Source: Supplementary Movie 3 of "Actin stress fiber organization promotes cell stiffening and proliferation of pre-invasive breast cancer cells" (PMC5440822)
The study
The authors use MCF10A-ER-Src cells, a human mammary epithelial line carrying v-Src fused to the ligand-binding domain of the oestrogen receptor, so that tamoxifen (TAM) switches Src on. They examine the actin cytoskeleton, cell mechanics, proliferation and cell behaviour after Src induction.

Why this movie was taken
It is the vehicle control (ethanol, EtOH, no TAM) for 3D culture in Matrigel, a reconstituted basement membrane, where the cells form multicellular structures called acini. The companion movie shows TAM treatment. Single panel, transmitted-light DIC, 10x objective, greyscale; no fluorescent marker. The methods give one image every 30 min for 3D cultures; the caption says 65 h of treatment. The printed clock reads 01:00 in the first frame and 08:30 in the last; with 136 frames at 30 min it appears to be hours:minutes restarting at 60, so the last frame would be about 68.5 h. No scale bar is visible.

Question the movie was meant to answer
How do the shape, size and outline of an acinus, and the position of its cells, behave over time without tamoxifen?

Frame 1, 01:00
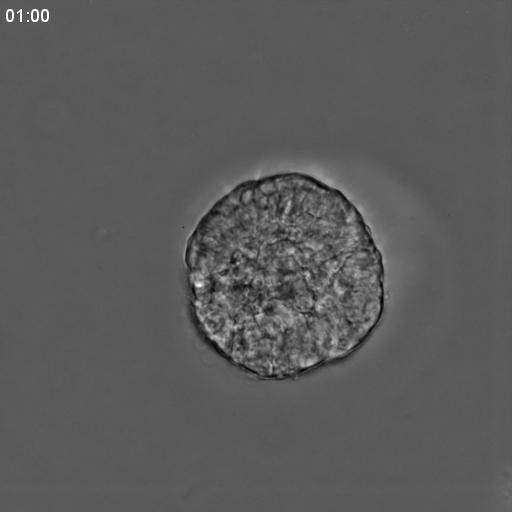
An acinus is a ball of mammary epithelial cells that organises itself inside basement-membrane gel. In other MCF10A work, the outer cells grip laminin through integrins, hold one another through E-cadherin junctions tied to cortical actin, and polarise; growth then slows while inner cells die to clear a lumen (PMC2666639 for the order of proliferation, arrest, polarity and luminal death). Its outline therefore reflects a balance between cortical and junctional tension, pressure from dividing cells, and resistance from the matrix. Src can upset this balance by remodelling adhesions and actin and driving proliferation. Here the v-Src–ER fusion has received only ethanol, so it should stay largely inactive, and the movie asks how an acinus behaves without that push.

At the start the acinus is already a many-celled, cohesive structure; without a scale or a lumen its stage of maturity is unknown. Its margin is nearly circular and smooth, with only shallow bulges where individual outer cells probably press outward, and no cell protrudes into or has left for the surrounding Matrigel, as expected if the outer cells are well attached to each other and to the matrix. Faint radial boundaries near the rim suggest elongated peripheral cells. The interior is granular throughout with no clear cavity, but unlabelled transmitted light through overlapping cells cannot tell a filled core from a lumen containing debris.

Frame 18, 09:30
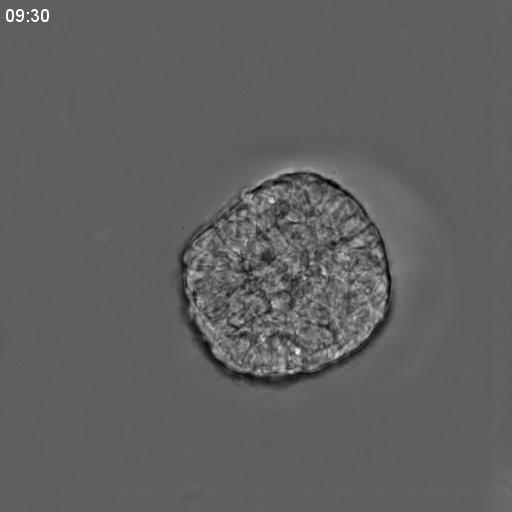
The acinus remodels its surface without losing cohesion: its outer cells move and change shape, but none leaves for the Matrigel. By 04:00–05:00 one flank has pushed out into a blunt bulge around a bright, rounded body, while a shallow indentation sits on the opposite lower flank. By 08:00 most of the bulge has been drawn back in, and by 09:30 the indentation has filled and the upper side beside the former bulge has flattened. A local push that reverses within hours suggests a cell rounding to divide or shifting within the layer, then being restrained by junctional and cortical tension; no division or death is resolved. The net increase in size is at most slight.

The internal texture is thoroughly rearranged, so the cells are probably moving past one another. Whole-acinus rotation, known in other mammary acini, is not evident here, as the bright body stays on the same flank until about 06:30. Radial cell boundaries now look clearer, consistent with elongated outer cells, though a focus shift could contribute.

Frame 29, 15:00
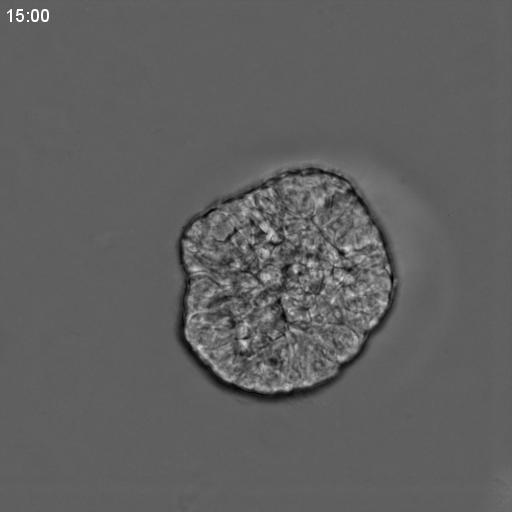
The acinus enlarges and shifts from a nearly round ball to a shallowly lobed one, probably because neighbouring groups of outer cells now bulge or contract unequally while still tied together. It first rounds up by about 12:00. From about 12:30–13:00 the upper flank flattens again and the lower opposite flank dents, and by 15:00 a sharper notch has formed on the side flank. Curved cell boundaries run inward from this notch, so the surface probably folds in where neighbouring cells meet. Contraction at the cells' outer ends, a cell withdrawing inward, or swelling and division on either side could each produce it, and the frames do not separate these.

Outer cells and core also turn together in the plane, by about 15° since 09:30, carrying the side flank toward the upper flank. Coherent rotation is known in other mammary acini (PMC4686989); here it is slow and partial, so cells shift position as a group as well as past one another.

Projected area rises by about 14%, mostly from 11:00 on, which fits growth, although flattening could contribute. Wedge-shaped outer cells at the lower margin converge on dark internal seams. These look like cell contacts or narrow clefts, and no open lumen is resolved. Every cell stays within the continuous margin, so cohesion holds without tamoxifen.

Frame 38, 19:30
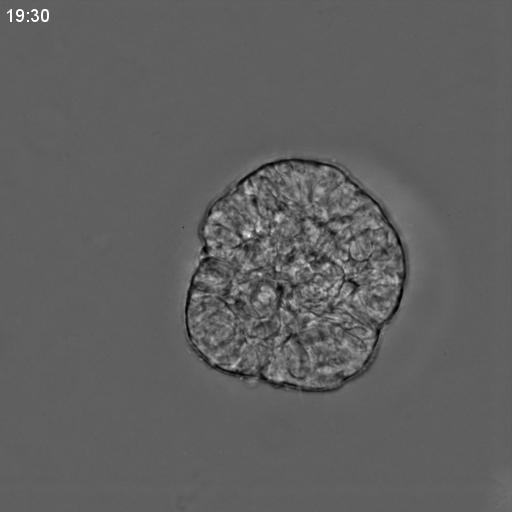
The acinus keeps reshaping itself through local pushes and folds while its outer layer holds together. The side notch from 15:00 persists, is most sharply cut at about 18:00 between two bulging groups of cells, and by 19:30 has moved slightly toward the upper flank. Outer cells and core turn the same way by several degrees, so part of this shift is the slow in-plane turn continuing and then stopping by about 19:00. Such a lasting cleft suggests a sustained imbalance between contraction at the fold and pressure from the cells beside it, rather than a brief fluctuation. The flattened upper flank rounds out again, and a second indentation marks the opposite lower flank by 19:30.

Beside that flank, a small knob protrudes at 16:00–16:30, broadens by 17:00 and merges into the margin by 18:00. It is probably a bleb or a cell's outer end, restrained by cortical tension and neighbours rather than an invading cell.

Elongated outer cells remain radially arranged, most clearly at 17:00–18:00. Rounded profiles appear inside by 19:30, but the sharper rim suggests a focus shift, so they need not be newly rounded or dividing cells. Any growth is slight, and no lumen is resolved.

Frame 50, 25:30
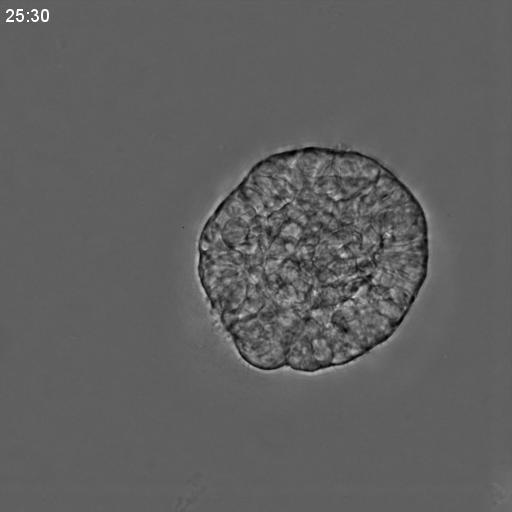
The acinus evens out its surface and then folds again at a new place, so these clefts are reversible deformations of a cohesive layer and not the start of fragmentation. The indentation on the lower flank is shallow at 20:30 and nearly gone by 22:30. The long-lived side notch shrinks to a trace, probably as tension along the margin equalises or neighbouring cells fill the gap. A fresh fold appears below it by 23:30 and, with a small persistent cleft at the base, sets off a blunt lobe by 25:30. Local swelling or contraction at the two folds could produce this lobe; its cells remain attached.

The outer cells form a clear radial palisade on the flank opposite the side notch, their inner ends meeting dark seams around a rounded-cell core. This suggests an organised outer layer, but shows neither polarity nor a lumen.

The acinus moves by about a tenth of its diameter, toward its upper flank and away from the side notch. Faint background structures barely move, so stage drift is an unlikely cause; pulling on the gel or flow of the gel itself are possible. The basal cleft keeps its relative position, arguing against much in-plane rotation. Net growth is negligible.

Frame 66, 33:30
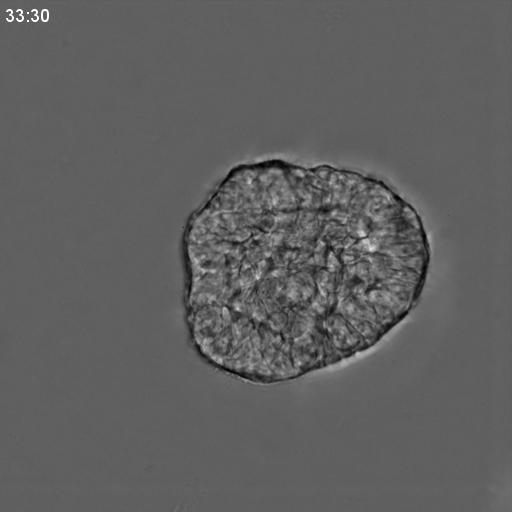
The acinus reabsorbs its lobe, enlarges a little, then deforms on a larger scale, from a ball into a blunt, angular body, with its margin unbroken. By 27:00 both folds have gone and the outline is nearly circular, supporting the view that lobes are reversible deformations. From about 28:30–29:30 one side flank pushes out to a blunt point. This becomes a straight edge by 32:00 and dents slightly by 33:30, while the lower opposite flank flattens. Whole arcs of the layer now straighten together, so tension is probably shared across many joined cells; uneven resistance from the gel or crowding inside could also contribute.

The corners on opposite sides shift in conflicting directions, which fits local remodelling better than in-plane rotation. Projected area rises by about 7%, nearly all of it between 27:00 and 31:00 as the acinus widens without shortening; growth is the simplest reading, though flattening could also explain it. Radial outer cells persist on the flank opposite the new dent, and long dark seams again border the core, perhaps aligned cell contacts; no lumen is resolved.

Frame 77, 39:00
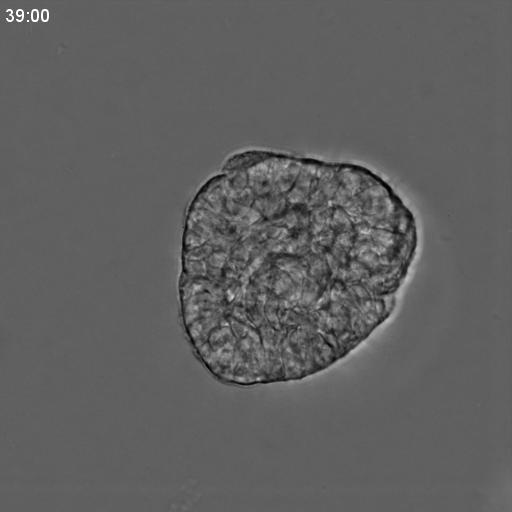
The acinus pushes out part of its upper flank and then holds it flat against the surface, so the layer deforms locally without releasing a cell. A small knob rises by 34:30, stands out as a rounded bump until about 36:00, then leans and broadens. By 39:00 it is a thin, dark cap with a cleft at one edge. It outlasts the 16:00 knob and spreads instead of simply merging, so it is probably a cell or cell end squeezed outward and then flattened along the acinus, perhaps confined by the gel; a large bleb remains possible.

The straight side flank rounds out, apart from a brief notch at 38:00, while a new fold cuts the opposite lower flank by 39:00. Radial outer cells, clear there at 34:30–36:00, are now less distinct, through rearrangement or a focus change. Curved seams enclose a rounded central domain, perhaps grouped core cells or debris; an open lumen is still unresolved. The acinus narrows slightly as it lengthens, indicating reshaping more than growth.

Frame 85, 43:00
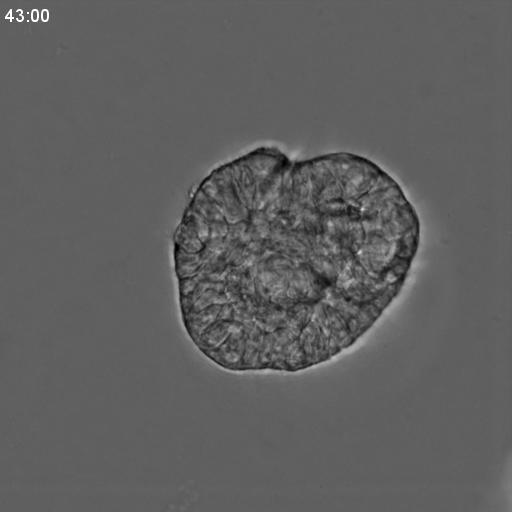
The acinus draws the flattened cap back into its surface and then folds beside it, so the outer layer still absorbs local pushes without losing a cell. The cap's cleft closes by 39:30 and the fold on the lower flank fades. From 41:30 dark material at the former cap gathers into a small knob, and by 43:00 a sharp notch cuts in next to it. The knob may be the same cell rounding up or being pulled back in, although its identity cannot be followed with certainty. Outer cells near the notch run inward in long streaks, consistent with contraction at the fold or bulging beside it.

The central domain becomes much better defined at 40:30–41:30, bounded by dark seams and surrounded by radial cells, then looks flatter by 43:00. Its persistence supports a core distinct from the outer layer, but it could be packed cells or a debris-filled lumen, and focus affects its clarity. The acinus shortens and widens slightly, so this is reshaping without clear growth.

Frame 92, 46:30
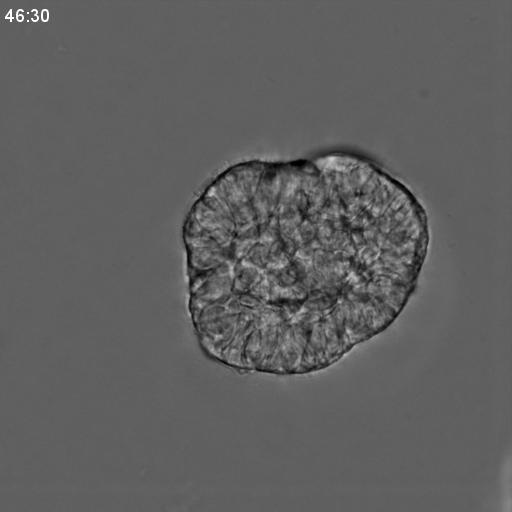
The acinus closes its deep notch within about two hours, then bulges just beside it, so tension along the outer layer is rebalanced while the cells stay joined. From 43:30 to 44:00 the knob appears to lean across the notch and flatten into a lens-shaped cap. By 45:00 the gap has filled and dark material lies flush with the surface, so the knob was probably a cell or cell end drawn back into the layer. From 45:30 the neighbouring margin rises as a pale, blunt bulge, bounded by a curved seam running inward. Local swelling, a rounding cell or a cell sliding over the surface could explain it; the blurred outer edge suggests part lies out of focus.

Radial outer cells now form a palisade around much of the rim, above a long dark seam at the base of the core. The central domain gives way to several rounded profiles by 46:30, favouring packed cells in this plane over an open lumen, although focus has probably shifted. The acinus moves slightly sideways without clear growth.

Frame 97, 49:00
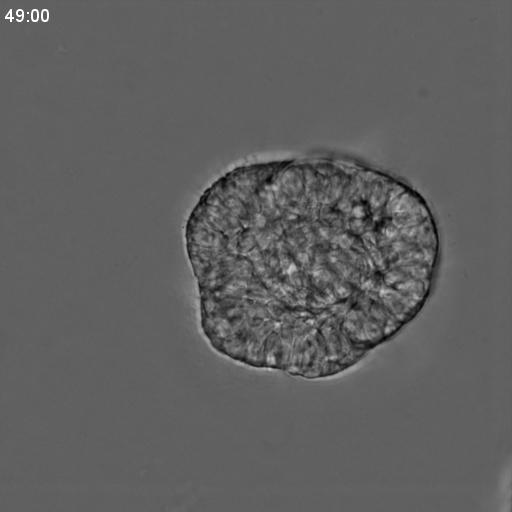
The acinus draws its pale upper bulge almost flush over two hours while folding elsewhere, so local deformations relax but the layer as a whole does not settle. The bulge is lower by 48:00 and only a thin pale strip by 49:00. Its cells were probably pulled back in by shared tension or spread along the surface, and none is seen leaving. A dark seam running inward from the former cap site suggests that a contact between neighbouring cells remains there. Meanwhile, the side flank opposite the widening end dents from about 47:30 and stays dented. By 49:00, folds at the base and the lower flank set off a blunt lobe.

Outer cells keep their radial order, and the seam beneath the core persists. Near one end of it, cells briefly converge like a rosette around 48:00, perhaps sharing a contact point. A bright spot with dark material in the core could be a dying cell or debris, but no lumen is resolved. The acinus shifts sideways and widens slightly without clear growth.

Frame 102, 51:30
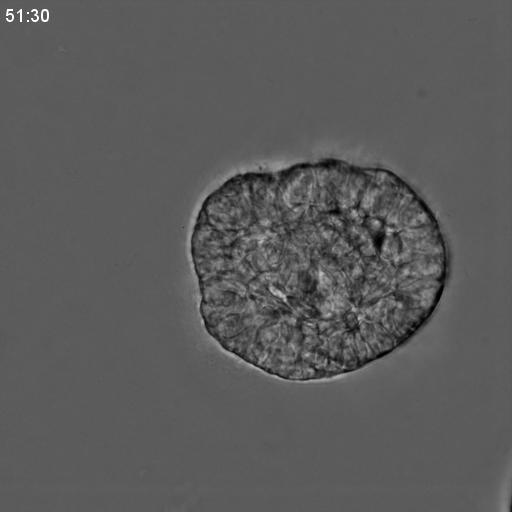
The acinus smooths its lower surface while its upper flank becomes scalloped, so local relaxation and new deformation continue side by side within one attached layer. The basal fold fades by about 50:30 and the lower-flank fold by 51:00, merging their lobe into a rounded margin. Shared tension or cells filling the folds could do this. The side dent shrinks to a small notch. Above, the last pale strip gives way to a dark edge by 50:00, then a low bulge rises between shallow dents. A rounded profile beneath it may be a swollen or rounding cell, but no division is seen.

Outer cells remain radial around much of the rim. Where they meet the core, the dark material becomes a compact wedge by 51:00–51:30, perhaps a dying cell, debris or a narrow gap. Cells converge again along the basal seam, so the rosette-like contact may persist or re-form. No lumen is resolved, and the acinus drifts sideways without clear growth.

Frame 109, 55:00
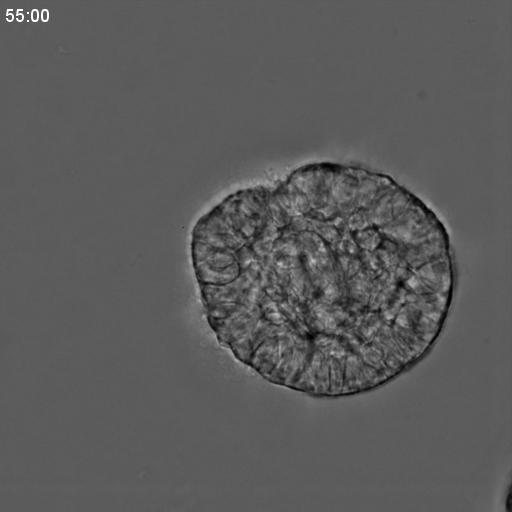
The acinus separates more clearly into a radial outer wall and a distinct core, while its upper flank folds in again. The low bulge there rises as a broad shoulder, and the shallow dent beside it deepens from about 53:00 into a step-like notch that persists at 55:00. Unequal pressure or contraction between neighbouring cell groups could hold it. The small side notch fades, and the cells stay joined.

By 54:00 tall outer cells form a thick palisade along the base, their inner ends meeting curved dark seams that enclose one or two rounded core domains. This strengthens the case for an organised outer layer, but the core remains textured and could be packed cells or debris; a focus change may sharpen the boundary. The dark wedge disperses by about 53:00, so a stable gap is unlikely. An oval profile outlined in the side wall at 55:00 may be a rounding cell, but no division is seen.

The lower margin moves outward and the acinus becomes modestly larger in both dimensions, consistent with slow growth, though flattening remains possible.

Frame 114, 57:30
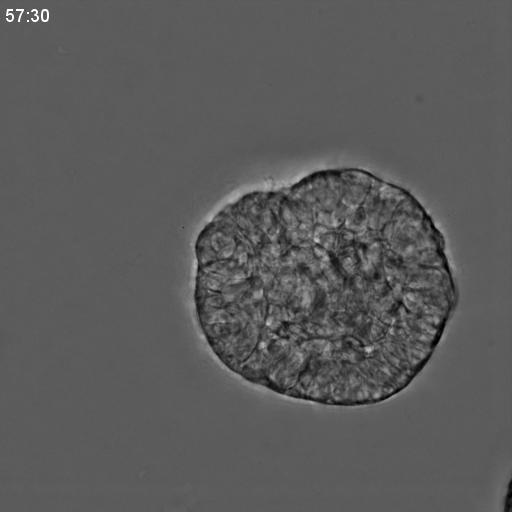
The acinus relaxes its upper fold and extends the tall-celled wall onto the side flank, so surface tension and internal order keep being adjusted within one attached layer. The upper notch first sharpens, with a dark body lodged in it at 55:30–56:00. A second dent briefly sets off a dome beside it. By 57:30 the dome blends into the margin and the notch is a shallow step. The dark body may be a contracted cell end or debris, and no cell leaves. Meanwhile the lower side flank smooths, and the opposite flank rises to a low, blunt point.

The oval profile in the side wall lasts until 55:30, with a line running across its inside, and gives way to radial, elongated cells by 56:00–56:30. Its short life would suit mitotic rounding, and the line could be a contact between two apposed cells, but neither chromosomes nor separating daughters are resolved and it could simply have left focus. A curved seam separates this wall from the core at 57:30, and the basal seam persists, supporting the wall–core distinction; the core stays textured, with no resolved lumen. The acinus shifts toward its base without clear growth.

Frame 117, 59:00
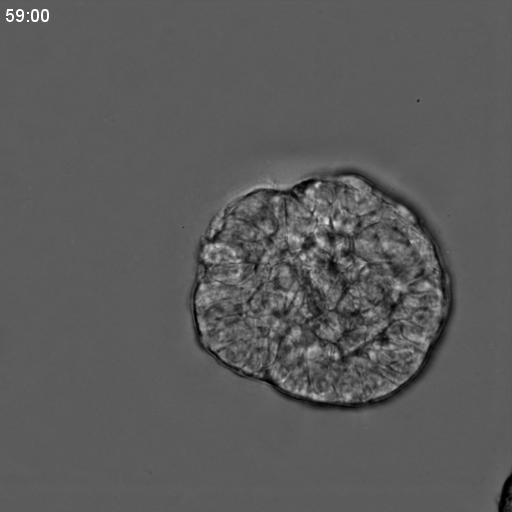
The acinus relaxes one bulge while raising and folding others, so its outer cells still trade local strain without separating. The blunt point on the side flank rounds off by 58:30, probably as neighbours share its tension. Beside the persistent upper step, the margin rises to a small peak at 58:00–58:30, then broadens into a shoulder. The lower flank, nearly straight until 58:30, shows a fold at 59:00 with a seam running inward, as if two cell groups meet there. A focus jump at 59:00 may exaggerate how suddenly it forms.

On the opposite side wall a rounded profile looks larger by 58:30, and at 59:00 a bright, granular body stands there against the margin. A cell rounding up, swelling or dying could look like this, although the focus jump prevents certain identification.

Inside, seams converge on a dark point at the inner ends of the wall cells at 58:00, with a bright granule beside it at 58:30; a shared contact or debris could explain this. The new plane at 59:00 shows many small, bounded profiles across the core, favouring packed cells there over an open lumen. The seam below them and the radial outer cells persist, supporting the wall–core distinction. There is no clear growth, and no cell leaves.

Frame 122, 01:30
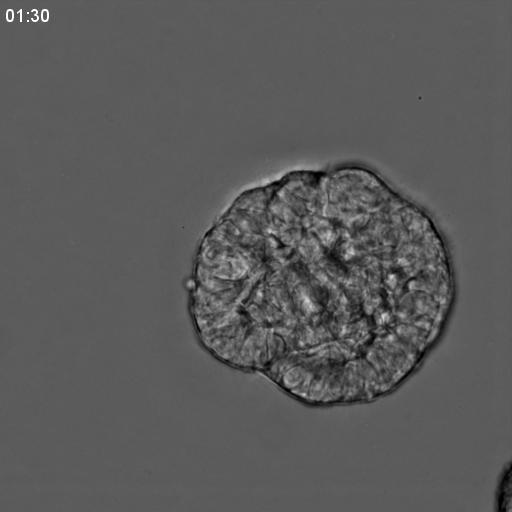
The acinus again separates a tall-celled basal wall from its core, while its surface becomes more lobed. The lower fold lasts the whole interval to 01:30 (61.5 h, as the clock restarts), so it was real and not just the focus jump. From 01:00 its inward seam joins a curved seam beneath the core, suggesting that the fold marks a contact between two cell groups. On the upper flank, the shoulder becomes a rounded dome with a narrow cleft beside it, perhaps from contraction at the cleft or swelling next to it.

The bright body in the side wall widens and fades over the next two hours to a whorled, rounded profile above a curved contact. It stays inside the wall, so a swollen or rounded cell, or a small group, is likelier than one leaving; no daughters are resolved. A tiny bead sits on the margin near it from 01:00, too small for a whole cell and probably a bleb or debris.

Bright granules appear along the inner ends of the basal wall cells at 00:30. By 01:00 bright and dark grains cluster inside the opposite wall, then become less distinct. They may be fragments of a dying cell, vesicles or small gaps; no open lumen is resolved. Growth is slight at most, and no cell leaves.

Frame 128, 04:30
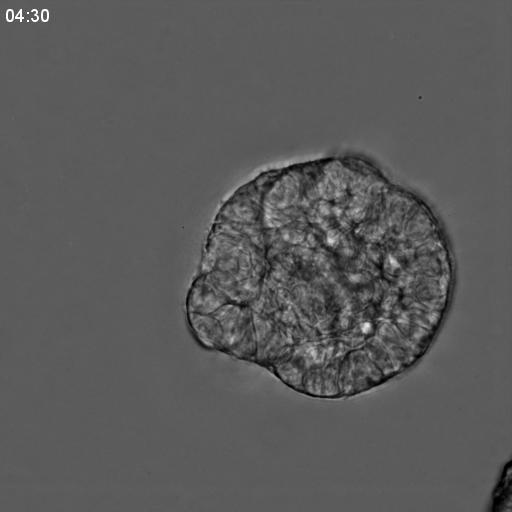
The acinus divides its side wall from the rest of the body along a long seam of cell contacts, then pushes out a lobe on that side while staying whole. By 02:30 a curved seam runs inward from the upper flank. By 03:00 it continues toward the lower fold, and it persists to 04:30. Two cell groups probably meet along it, though a focus shift may make it clearer. At 04:30 a sharp notch sets off a blunt lobe between the side flank and the lower fold. Branching contacts show that the lobe holds several joined cells, so it is not a bleb or a lone invader. Contraction at the notch or crowding inside could produce it.

The upper cleft closes by about 02:30 and that flank straightens. A rounded profile there at 02:30–03:00 gives way to elongated cells, with no daughters resolved. The bead on the side margin is flat at 02:00, but small bumps show there again at 02:30 and only low traces remain by 04:00, which suits repeated blebbing or clinging debris. Palisade cells remain along the base and opposite wall. A bright granule at their inner ends from 04:00 may be debris; no lumen or clear growth is evident.

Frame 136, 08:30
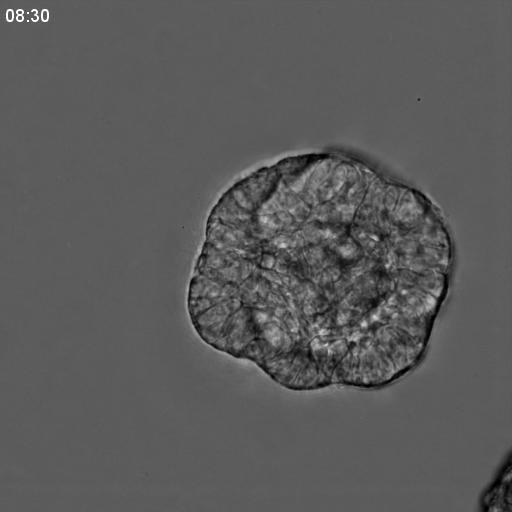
The acinus draws its side lobe back toward the main margin but folds at new places, ending more scalloped yet still whole. The notch above the lobe opens out by 06:00–07:00, leaving only a shallow dent. The lower fold persists, while a basal fold appears by 06:00 and remains at 08:30 (68.5 h), setting off a group of radial cells. By 08:00 the opposite flank is also indented. Uneven contraction or crowding among joined cells could produce these folds.

The long seam breaks up below its upper portion, so it probably marked changing contacts or a passing focal plane rather than a permanent division. Bright grains gather along the inner ends of the basal wall cells by 08:00–08:30, perhaps debris or vesicles; the core remains textured, with no resolved lumen.

There is no clear growth in this interval. Over the whole movie, however, this control acinus gains about half its starting projected area (mean diameter up by about a quarter) and reshapes repeatedly, but no cell is seen leaving. Cohesion without tamoxifen therefore means neither a static outline nor arrested growth, and Src's effect must be judged against both.

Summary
Mammary epithelial cells in basement-membrane gel form a cohesive acinus. In other work, integrins grip the matrix while E-cadherin junctions and cortical actin join the cells. Here the outline probably reflects shared tension against pressure from growth and cell rearrangement. The acinus begins nearly round (01:00), then folds and bulges repeatedly: a side notch lasts from about 15:00 to 22:30, a lobe forms by 25:30 and is reabsorbed by 27:00, and an upper cap at 39:00 is drawn back by 45:00. Tall radial outer cells become clearer around a textured core, especially at 46:30 and 54:00–57:30. The acinus ends scalloped but whole (second 08:30, about 68.5 h). Mean diameter rises by about a quarter and projected area by about half, mostly in three spurts (about 11:00–15:00, 27:00–31:00 and 51:00–56:00) separated by plateaus. This probably reflects real growth, though flattening could contribute. Rounded bodies in the wall (55:00, 59:00) may be dividing or dying cells, but no division, death or open lumen is resolved.

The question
The movie answers partly. Without tamoxifen, this acinus stays cohesive and compact, enlarges in steps, and changes from nearly round (01:00) to multi-lobed (second 08:30). Its outline fluctuates: lobes and notches at 25:30 and 46:30 later relax, while others form. No cell is seen leaving for the Matrigel. In the companion tamoxifen movie, by contrast, rounded cells bulge from the surface by about 38 h and one is free in the gel by 44:30. Cell positions are answered less well. Outer cells and core turn together by roughly 20–25° in plane between about 08:30 and 19:00, then drift back by about as much by 49:00; no sustained rotation follows. Internal texture also rearranges locally, and it carries over better between frames late in the movie, which could mean slower rearrangement or steadier focus. A radial wall with a distinct core becomes apparent (57:30), but unlabelled cells cannot be tracked. One acinus per condition cannot show what is typical.

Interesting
The outer cells look tall and palisade-like, ending at dark seams around the core (46:30, 57:30, second 08:30). This could mean apicobasal organisation, perhaps with several internal centres. I am fairly sure of the radial arrangement and unsure of polarity. Confocal imaging of laminin, GM130, ZO-1 and a membrane marker would test it.

Folds often coincide with inward-running seams and mostly reverse. Local actomyosin contraction at cell contacts could cause them, as could neighbouring swelling or division. The folding is clear but its cause is not. Live myosin, F-actin and nuclear reporters, with local laser ablation or blebbistatin, would separate these.

The acinus wanders by about a tenth of its diameter and turns slightly, and overall one side flank advances while the opposite flank ends nearly where it began. From 46:30 a small particle outside the acinus stays almost still while the acinus moves, so stage drift does not explain that displacement. Uneven growth, pulling on the gel or gel flow are possible. Another structure, probably an acinus, encroaches from the same general side late on (57:30, second 08:30); whether they pull on each other is a guess. Embedded beads, wider fields and isolated acini would test it.

